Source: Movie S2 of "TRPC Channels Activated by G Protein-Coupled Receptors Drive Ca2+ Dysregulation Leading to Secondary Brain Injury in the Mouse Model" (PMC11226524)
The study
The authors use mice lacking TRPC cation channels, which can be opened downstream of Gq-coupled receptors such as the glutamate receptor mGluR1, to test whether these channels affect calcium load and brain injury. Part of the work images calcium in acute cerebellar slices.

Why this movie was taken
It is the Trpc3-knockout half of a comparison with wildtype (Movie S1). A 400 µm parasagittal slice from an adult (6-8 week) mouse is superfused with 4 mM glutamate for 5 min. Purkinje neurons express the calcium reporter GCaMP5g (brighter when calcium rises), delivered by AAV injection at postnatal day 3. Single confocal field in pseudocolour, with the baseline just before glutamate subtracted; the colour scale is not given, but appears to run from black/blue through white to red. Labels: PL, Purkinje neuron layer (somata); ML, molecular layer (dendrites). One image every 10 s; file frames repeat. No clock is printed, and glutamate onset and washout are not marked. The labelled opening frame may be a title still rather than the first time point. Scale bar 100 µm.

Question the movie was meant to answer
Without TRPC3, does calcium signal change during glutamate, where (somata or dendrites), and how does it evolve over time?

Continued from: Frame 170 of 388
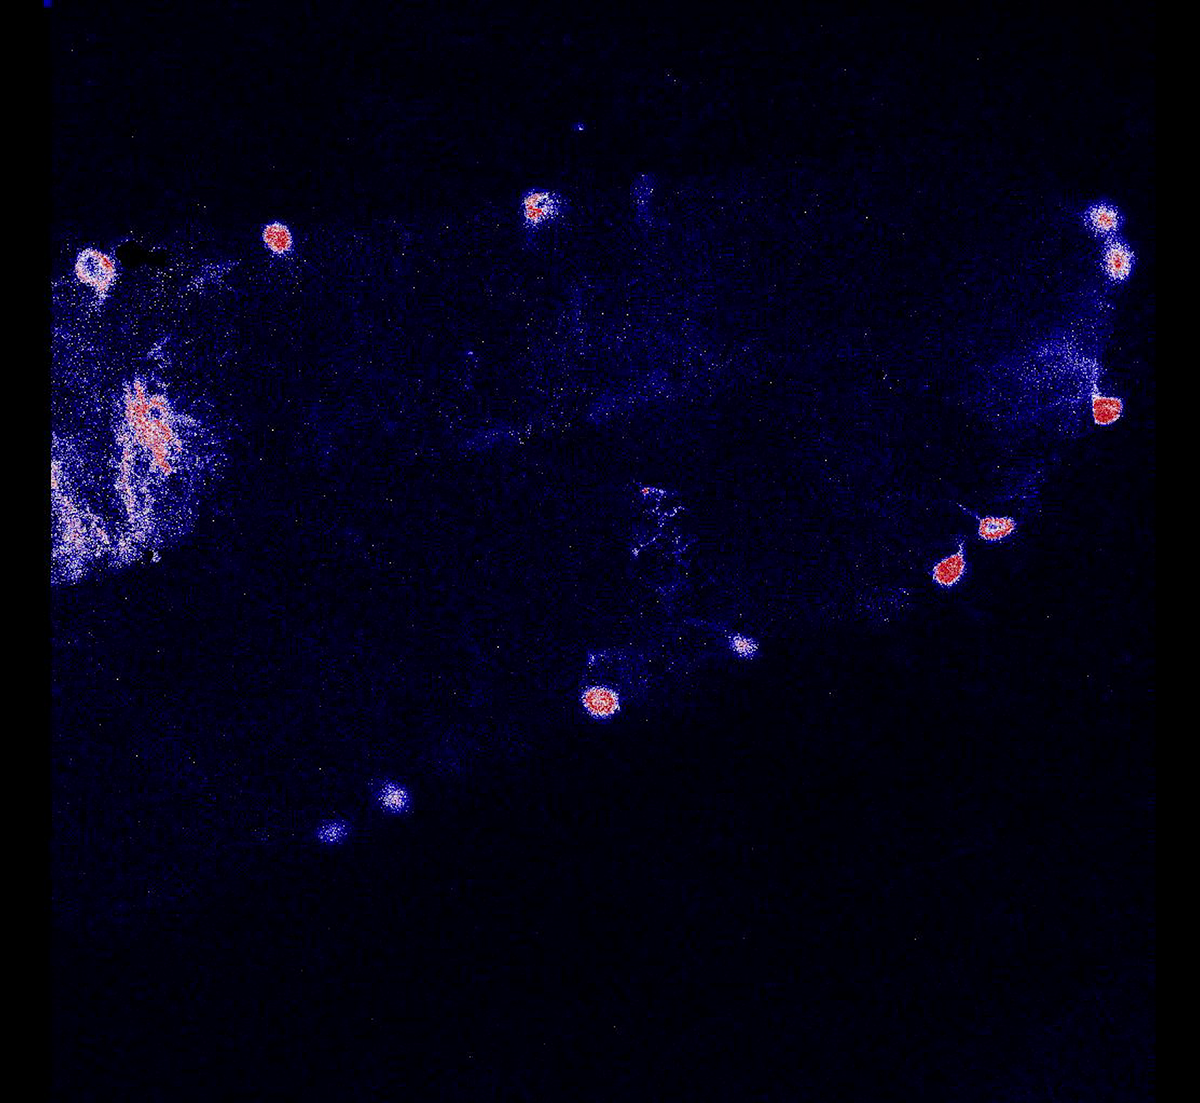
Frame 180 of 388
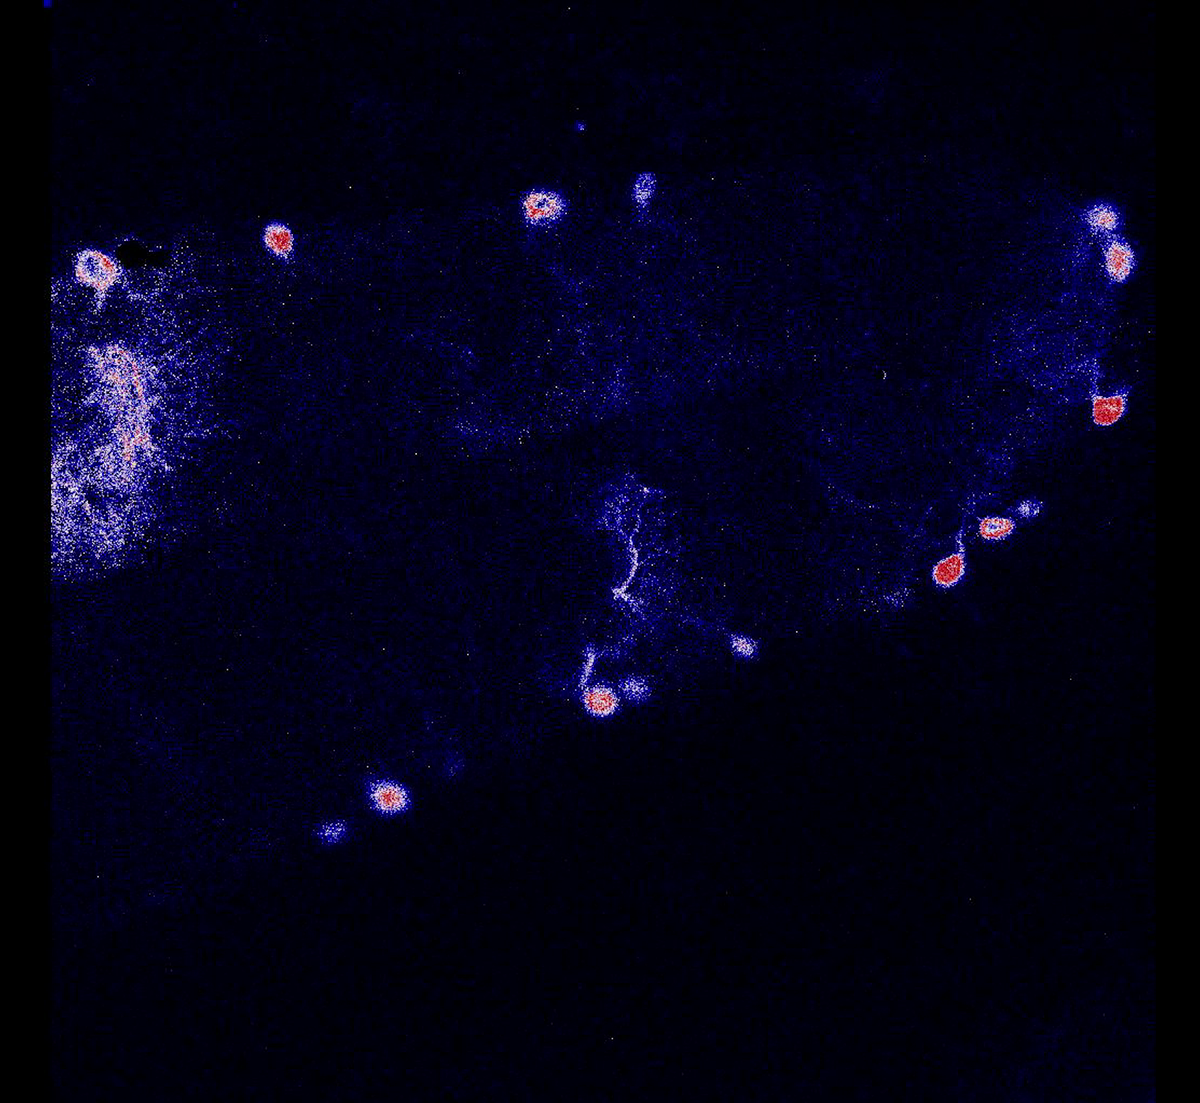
Dendritic calcium in the knockout is catching up with somatic calcium, most clearly in the middle of the lower bank. The tuft that lit earlier is now joined by a bright, curved trunk with a haze of fine branches, and a neighbouring active soma gains signal along its primary dendrite. The tuft preceding the trunk again suggests inward spread within the arbor. A gap still separates trunk from soma, and a faint new soma beside the active one could own the arbor instead.

Recruitment continues within one sampling step: a weak lower-bank neuron strengthens, and another faint soma appears near the fold's end. An upper-bank soma, probably the one that fell, partly regains signal, favouring calcium fluctuation or a focus shift over permanent shutdown.

In the arbor farthest from the fold's end, the bright zone moves a further 30 µm or so toward the soma while the outermost branches dim to less than half, as if a band of raised calcium were travelling inward and clearing behind itself. The soma above moves less than 2 µm, so sideways displacement of the dendrites cannot explain this. Swelling that tilts branches through focus remains possible.

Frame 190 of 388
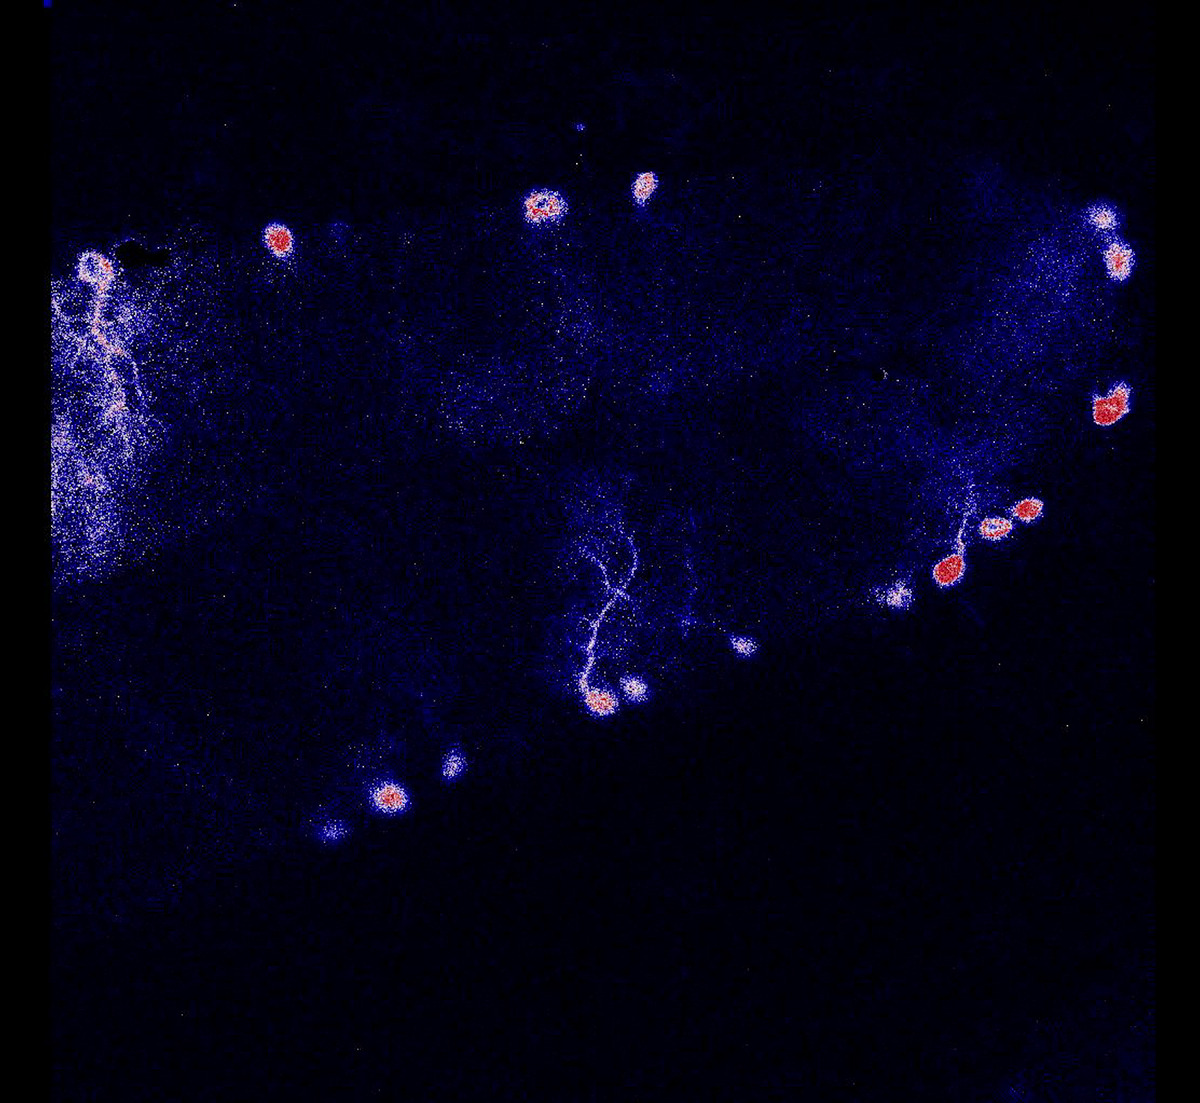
Calcium elevation in the knockout Purkinje neurons now runs continuously from soma to dendrite in at least two cells. In the middle of the lower bank, the gap between trunk and soma fills in within one sampling step, and a second branch lights. The outer branch barely moves, favouring calcium filling over displacement, though a small focus change could help. This arbor therefore belongs to the already active soma, not its fainter neighbour as I suggested. That soma rose 20–30 s before its outermost tuft, so a purely inward wave is ruled out as the trigger for the cell. In the upper-bank neuron farthest from the fold's end, the inward band reaches the primary dendrite about 60 s after it began at the pial edge, covering some 200 µm at roughly 4 µm per second.

Recruitment is broadening: near the fold's end a faint soma becomes strong, others strengthen on both banks, and diffuse dendritic haze spreads through the molecular layer. The recovering upper-bank soma argues against lasting shutdown. Voltage-gated entry and IP3-driven store release probably sustain this load without TRPC3.

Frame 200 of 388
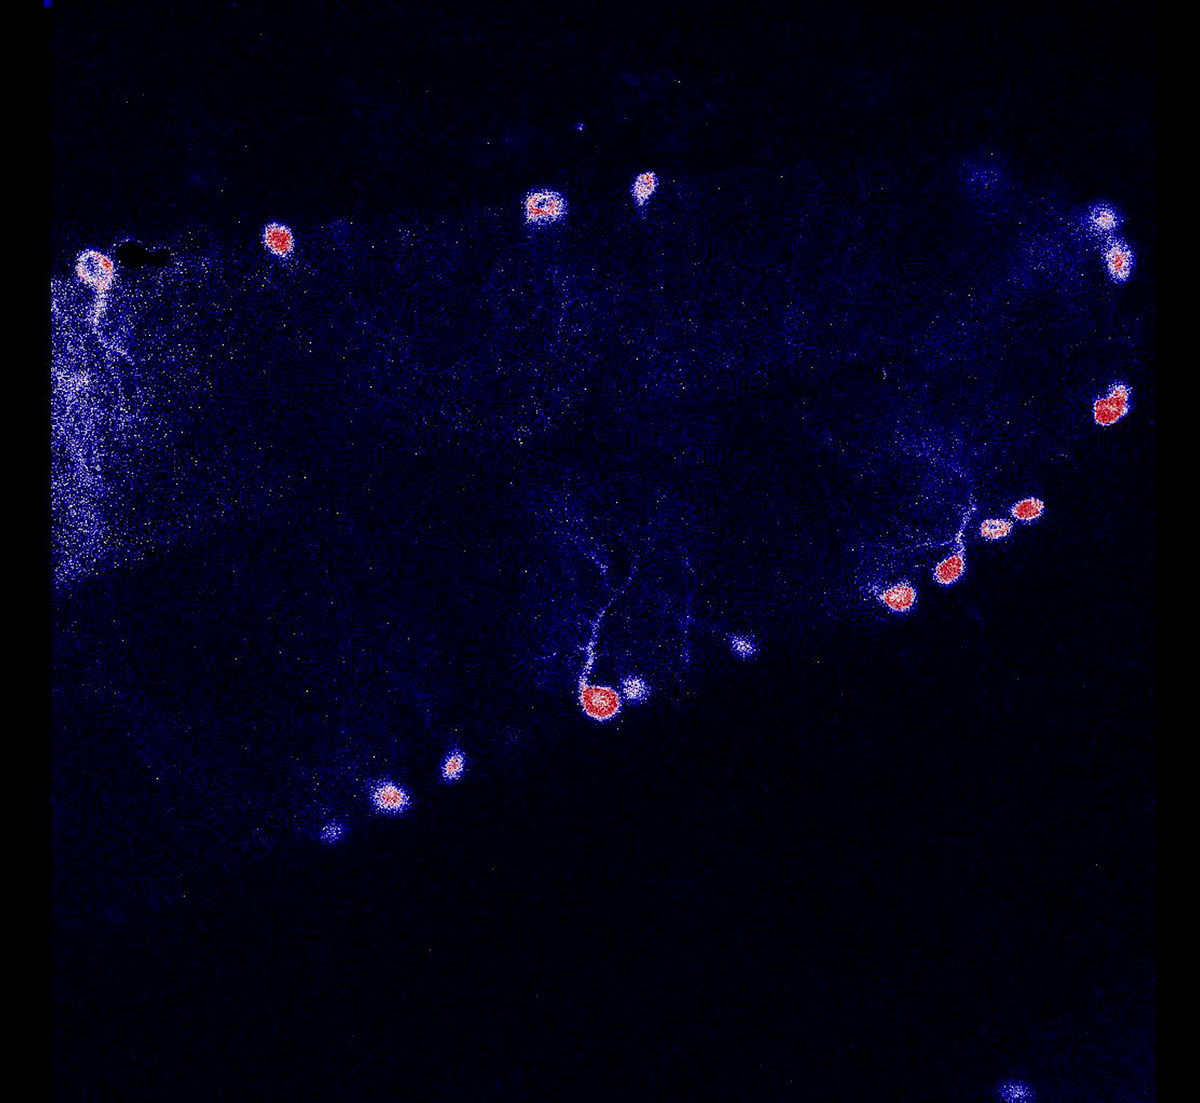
Dendritic calcium is falling in the knockout Purkinje neurons while somatic calcium holds or climbs, so the continuous soma-to-dendrite load was brief. In the middle of the lower bank, the trunk dims and its outer branches nearly vanish within one sampling step, just as their soma turns strong. The arbor farthest from the fold's end and the haze near that end also weaken, yet their somata stay high.

Thin dendrites, with more membrane per volume, probably clear calcium faster through pumps and Na⁺/Ca²⁺ exchange once voltage-gated channels inactivate or stores empty; in cultured cerebellar slices the calcium pump PMCA2 is concentrated in the distal Purkinje dendrites [PMC3830849]. Loss of TRPC3 need not be the cause of this brevity: the wildtype slice's arbors also fade after about 50 s of strong signal. Swelling that moves fine branches out of focus could also dim them.

Not every arbor fades: near the fold's end a faint soma becomes strong with fine processes, and a side branch appears on its neighbour's dendrite. Another lower-bank soma strengthens, and a cell beyond this fold brightens, so recruitment continues cell by cell.

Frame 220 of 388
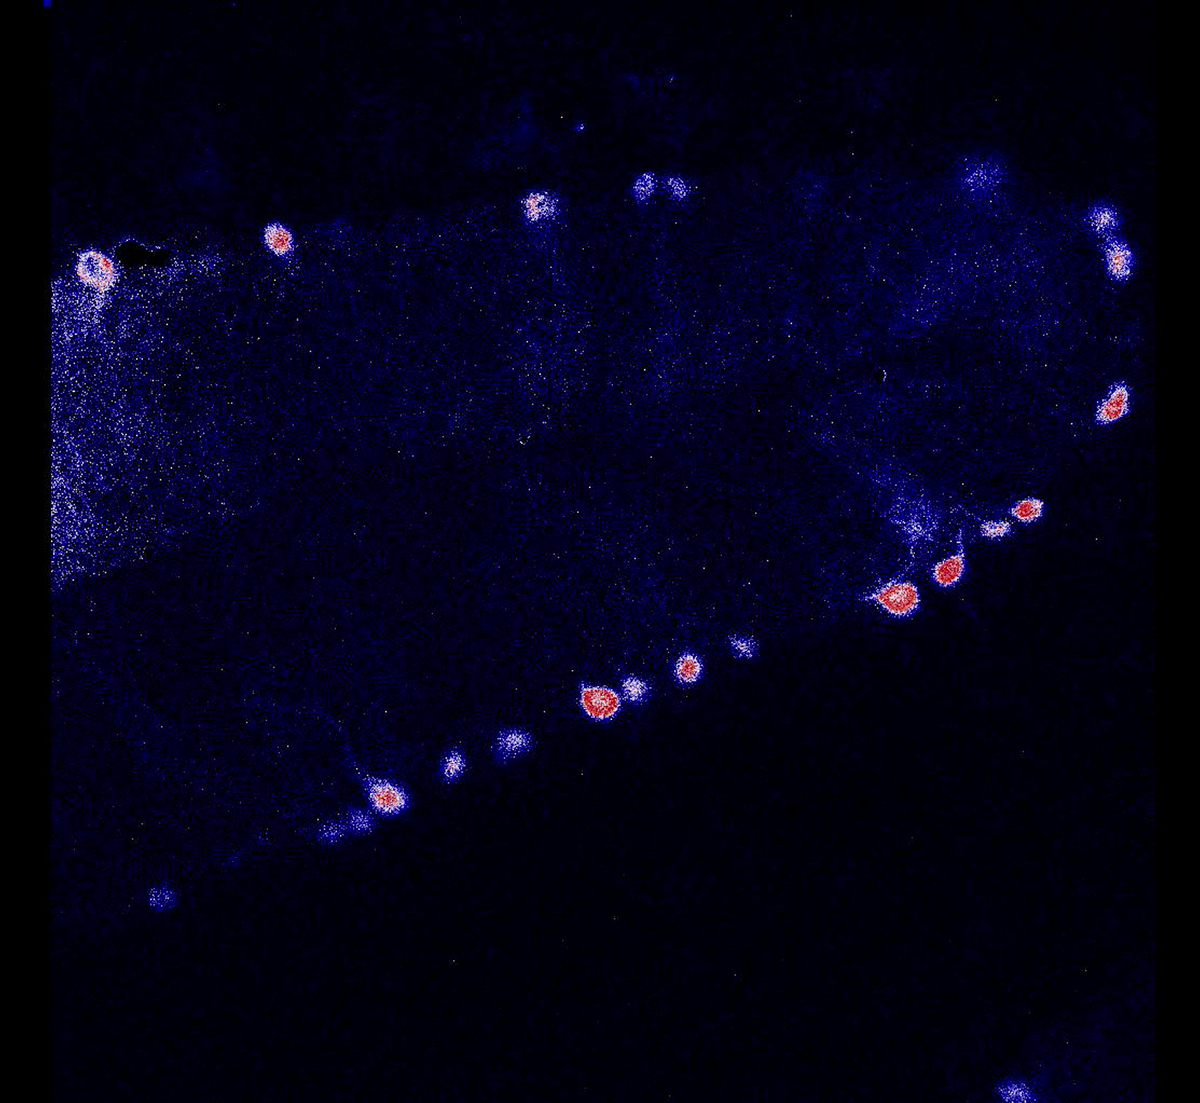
Somatic calcium stays high in many knockout Purkinje neurons while most resolved dendritic signal is lost. In the middle of the lower bank, the trunk shrinks to a stump and then disappears over two sampling steps, yet its soma remains strong. The left neuron keeps its soma but loses its primary dendrite.

Recruitment appears to continue: a strong soma emerges beside the mid-bank pair within one step and persists, and fainter ones follow along the lower bank. Near the fold's end, one dendrite fades as a compact arbor lights beside it, probably belonging to the neighbouring soma, which strengthens. Dendritic calcium can therefore probably still rise late without TRPC3.

Two upper-bank somata dim, one losing its hollow outline, and a faint soma appears beside the other. Clearance could explain the dimming, but lost outlines alongside new somata also suggest swelling is moving cells through focus. That weakens my earlier case for fast dendritic clearance, and some "recruited" somata may simply have entered the plane.

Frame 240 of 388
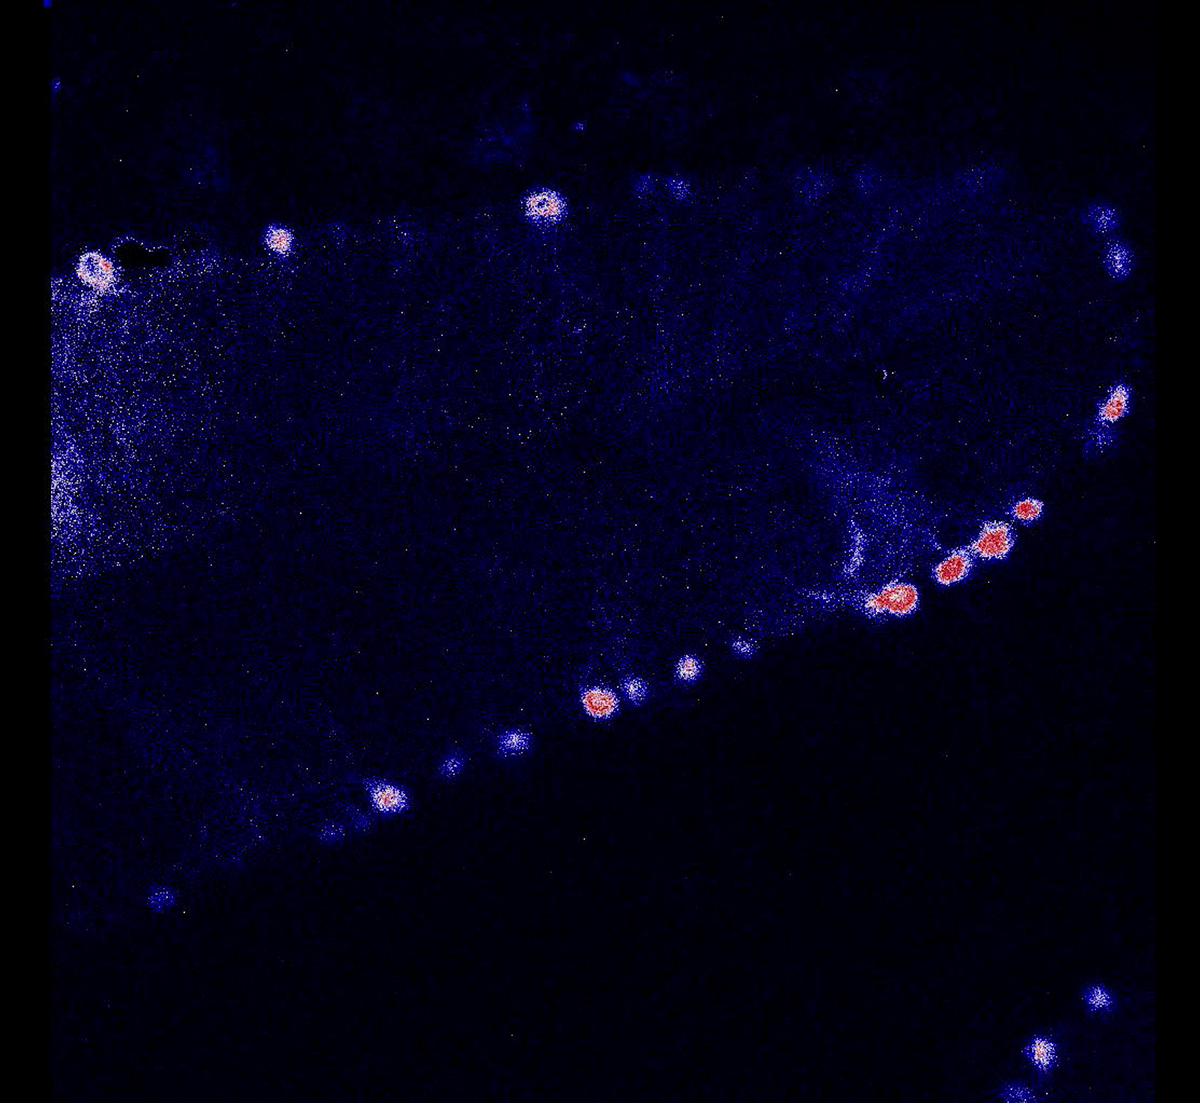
Calcium load in the knockout Purkinje neurons is now diverging: a cluster near the fold's end intensifies while several other somata fade. In the first sampling step, the compact arbor there expands into a broad fan reaching into the molecular layer. In the next, the fan recedes, a thick branch and a sideways process light beside the nearest soma with a small bulge of signal at their meeting point, and a large strong soma appears two places along. Dendritic calcium can therefore still rise late without TRPC3, probably through voltage-gated entry or store release restarting locally. The large soma is centred about 10 µm from the weak, hollow one that stood there and has no dimmer centre, so it is probably a different neuron, at another depth, rather than the weak cell strengthening. Late recruitment may thus reflect glutamate reaching deeper cells, or tissue moving through focus.

The two uppermost somata at the fold's end and several lower-bank cells dim, consistent with clearance, though glutamate washout is unmarked. One small lower-bank soma brightens and fades within two steps. Cells beyond the fold keep appearing.

The upper-bank soma regains its hollow outline, so its earlier loss was reversible, which fits fluctuating calcium or shifting focus better than steady swelling.

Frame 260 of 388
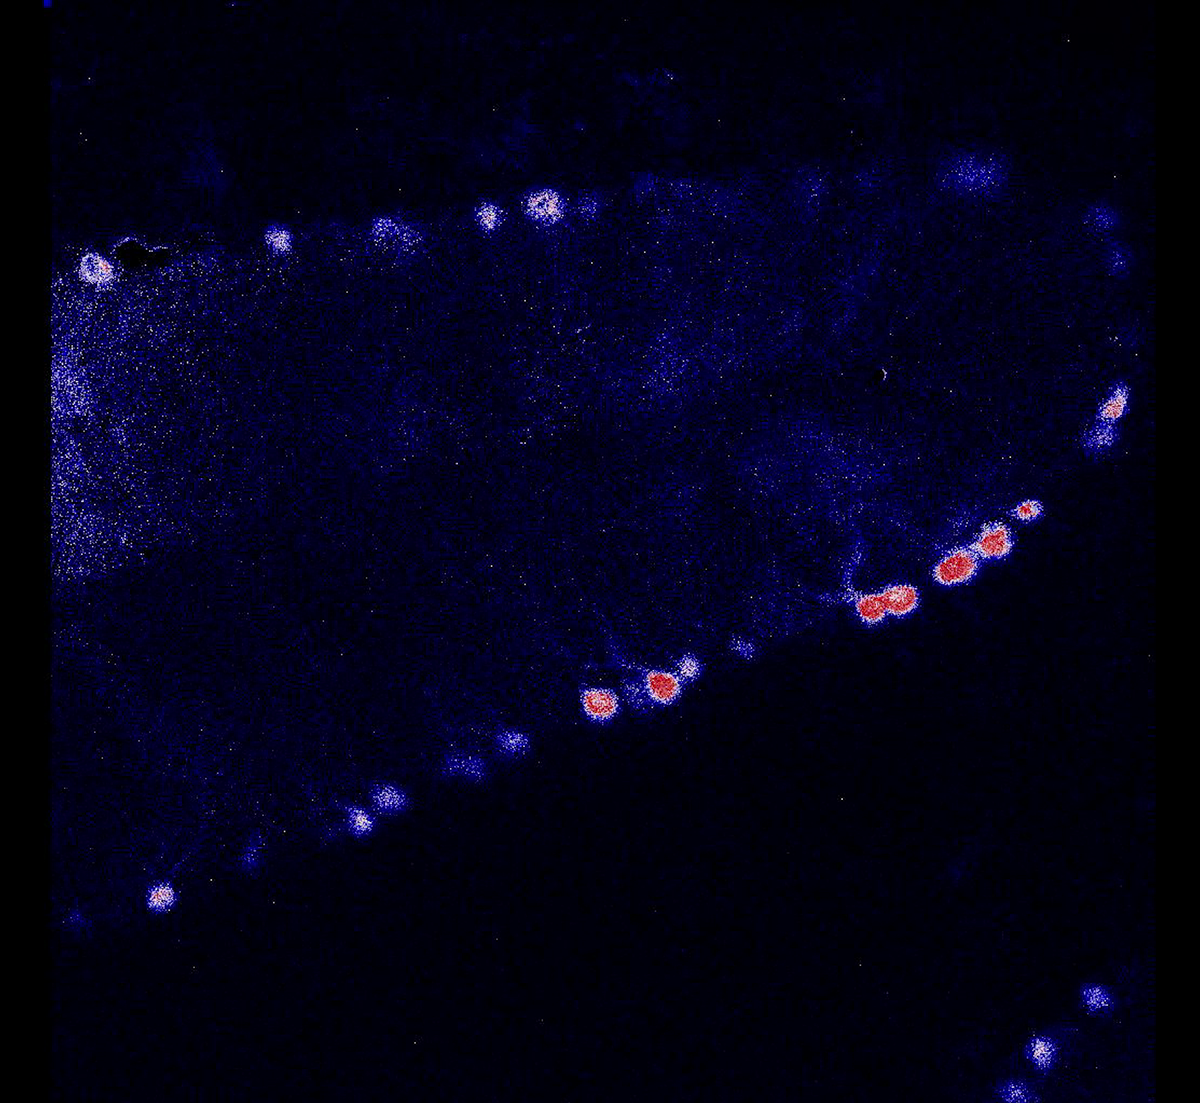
Individual Purkinje neurons in the knockout are now showing a sequence: dendritic calcium rises first, then the soma, and the dendrite fades while the soma stays high. In the middle of the lower bank, a thin branched dendrite lights with no strong soma at its base; one sampling step later a strong soma appears there and the branches dim. Near the fold's end, a soma ignites where the previously lit trunk and sideways process meet, beside an already strong neighbour, and then the trunk and fan weaken. This order is not universal, since an earlier mid-bank neuron raised its soma before its branches.

Adjacent somata hold position, so a focus shift explains this order poorly. Voltage-gated entry or IP3-driven release probably starts in each arbor and invades the soma, where larger volume slows clearance.

Single somata also strengthen on both banks while others fade, so the load keeps turning over cell by cell without TRPC3.

